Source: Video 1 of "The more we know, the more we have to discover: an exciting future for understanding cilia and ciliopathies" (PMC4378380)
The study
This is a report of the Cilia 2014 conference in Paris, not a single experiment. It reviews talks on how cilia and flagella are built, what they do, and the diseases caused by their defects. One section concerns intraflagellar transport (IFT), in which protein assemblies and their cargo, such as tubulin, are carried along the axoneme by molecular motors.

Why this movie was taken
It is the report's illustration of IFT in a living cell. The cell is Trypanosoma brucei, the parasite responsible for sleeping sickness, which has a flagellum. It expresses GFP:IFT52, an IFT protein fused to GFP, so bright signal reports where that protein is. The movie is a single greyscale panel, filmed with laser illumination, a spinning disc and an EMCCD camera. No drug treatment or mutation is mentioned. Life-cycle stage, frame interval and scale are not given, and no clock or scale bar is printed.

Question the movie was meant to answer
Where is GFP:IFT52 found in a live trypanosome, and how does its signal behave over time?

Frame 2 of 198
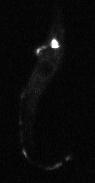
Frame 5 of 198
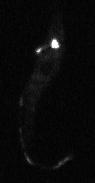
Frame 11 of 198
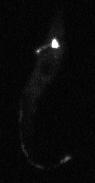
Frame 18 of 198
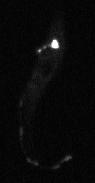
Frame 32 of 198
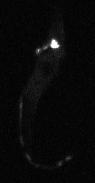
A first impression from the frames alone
The bend patch behaves like a second flagellar tip: it gathers, stretches, dims and rebuilds without visible passage onward. Frames: beads repeatedly pass outward from the pool. The patch at the end of the line becomes compact (e.g. 7, 80, 125, 142, 165, 192), stretches (13, 48, 136, 170) or dims (144, 181) at nearly the same place, and no train is followed past it. This resembles the accumulation and clearance cycle at the distal tip. At 142 the patch stands almost detached from the line. Known: a dividing trypanosome grows a short new flagellum with its own IFT beside the old one. Inference: the line could be that flagellum. The simpler alternative is one flagellum turning out of focus at the bend, where trains seen along the optical axis would also look compact.

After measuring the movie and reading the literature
Bright patch near trypanosome flagellum base
In one trypanosome cell, a bright patch near the flagellum base stays in place while its brightness rises, falls and slowly fades, and the single-plane movie cannot show whether it is the tip of a young second flagellum or the place where the only flagellum leaves the focal plane.

The protein GFP:IFT52 marks transport trains moving along the trypanosome flagellum. In this one cell a bright line leaves the basal pool, reaches a patch at the cell edge about 17 px away, and disappears; a flagellum with clear trains comes into view about 42 px further on. The first reader suggested the patch might be the tip of a second, young flagellum.

What decides between one flagellum and two is whether trains pass the patch and go on. That was tested and is unresolved. Of 12 testable patch peaks, 9 have a train entering the visible flagellum about 30 frames later, but trains are so frequent that chance gives as many (p 0.69-0.86). A continuous correlation reaches r=0.41 at 30 frames (p=0.045, one of five filters), yet comes from the first half of the movie and is absent in the second. The same test inside the visible flagellum succeeds easily (r 0.53-0.65).

The patch itself is real. Its outer edge holds position (SD 0.62 px) while its brightness peaks 15 times, irregularly. Two corrections are needed. It loses 63% of its brightness over the movie, while pool box and cytoplasm lose about 15% and the visible flagellum shows no trend. Bleaching alone cannot explain that; a change of focus, or a draining store, could. And waves do go slightly past it: 11 of 15 peaks are followed by a peak at the far edge (8 expected, p=0.027), then are lost within about 5 px. The genuine distal tip shows a similar short delay, so this fits either reading.

Trains in the line appear at about 1 px/frame, against about 2.5 in the visible flagellum. A tilted segment would make trains look both slow and bright. But tilt alone needs more depth than the cell plausibly offers, and the line does not blur towards its end. Trains may also be slower there, or belong to a short growing flagellum.

Anatomy favours one flagellum: an old flagellum should also leave the pool, yet only one line is seen. But a new tip is held against the old flagellum, so they could overlap. The clipped pool hides how many basal bodies there are, and retrograde tracks could not be tested reliably.

I put one flagellum leaving focus at 0.60 and a new flagellum at 0.33; both causes are inferred. IFT in growing flagella is already reported, and the source paper says nothing about the patch. A volume stack with axoneme and basal-body markers would settle it.

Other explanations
(1) Short new flagellum beside the old one, patch = its tip (perhaps overlying the old flagellum). About 0.33. For: fixed sharp end; slow trains; patch brightness persists longer than passing trains (autocorrelation at lag 4: patch 0.32, train -0.04, distal tip 0.70); fade independent of the visible flagellum; no demonstrated passage onward. One nucleus visible is compatible with early duplication (general knowledge). Against: no separate old stub; 11 of 15 waves reach the far edge of the patch (also compatible with a tip); no retrograde track seen to start there, but this negative is weak: antero/retro power 2.2-3.5 in the line vs 7-11 in the visible flagellum, and the slope scan found no retrograde peak even where retrograde tracks should exist. Two basal pools cannot be resolved: the pool is clipped, 14-27 saturated pixels.
(2) Resident IFT store at pocket exit on one flagellum. About 0.06. For: fixed position, slow fade. Against: signal moves through it.
(3) Pure artefact (drift, codec, repeated frames). About 0.01. Pool centroid stays within about 0.7 px in y and 1.4 px in x; frame differences are even after frame 1, which was dropped.

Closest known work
Nearest opened: PMC4518613 (read in full). T. brucei IFT amount per unit length is constant during flagellum growth, with live TdTomato::IFT81. Same: IFT in growing flagella. Differs: no tip-patch cycling; constant density would not by itself predict a line several times brighter than the visible flagellum. Left as new: at most the gather-and-dim behaviour of one patch in one cell, of unknown identity.
PMC4003483 (passages): GFP::IFT27 kymographs, anterograde 2.5 and retrograde 3.8 um/s, said similar to GFP::IFT52. Does not treat the segment beside the pool in the passages read.
PMC1857822 (passages): the new flagellum's tip is attached to the side of the old one, so a new tip near the base would be ordinary anatomy.
PMC11321045 (passages): IFT81 kymographs, some arrested trains.
PMC11148470 (passages): IFT speed in Leishmania; no proximal slow zone in the passages read.
PMC5662288 (abstract opening only): train remodelling at the Chlamydomonas tip.
Probable parent study, Buisson 2013 J Cell Sci, known only from reference lists; not read. PMC6279389 could not be opened.

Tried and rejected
Event pairing patch to train: 9 of 12, chance level, p 0.69-0.86. Cross-correlation of raw line segments with the reappearance point: not significant, although the same measure finds visible-flagellum pairs. Pixel-wise lagged maps of the hidden path: faint spots near (42,70) at lag -18 and at the patch at -24 to -30, not followable above noise. Whole-line matched filter: p 0.14-0.23. The p=0.045 is one of five filters, uncorrected, not counted as proof. Retrograde tracks from the patch: none shown, test under-powered. Two pools: prevented by saturation. Power: if half the patch variance came from shared trains, r about 0.55 (0.44-0.64) is expected, at 30% 0.42 (0.25-0.56); observed 0.41 fits partial sharing but does not establish it.

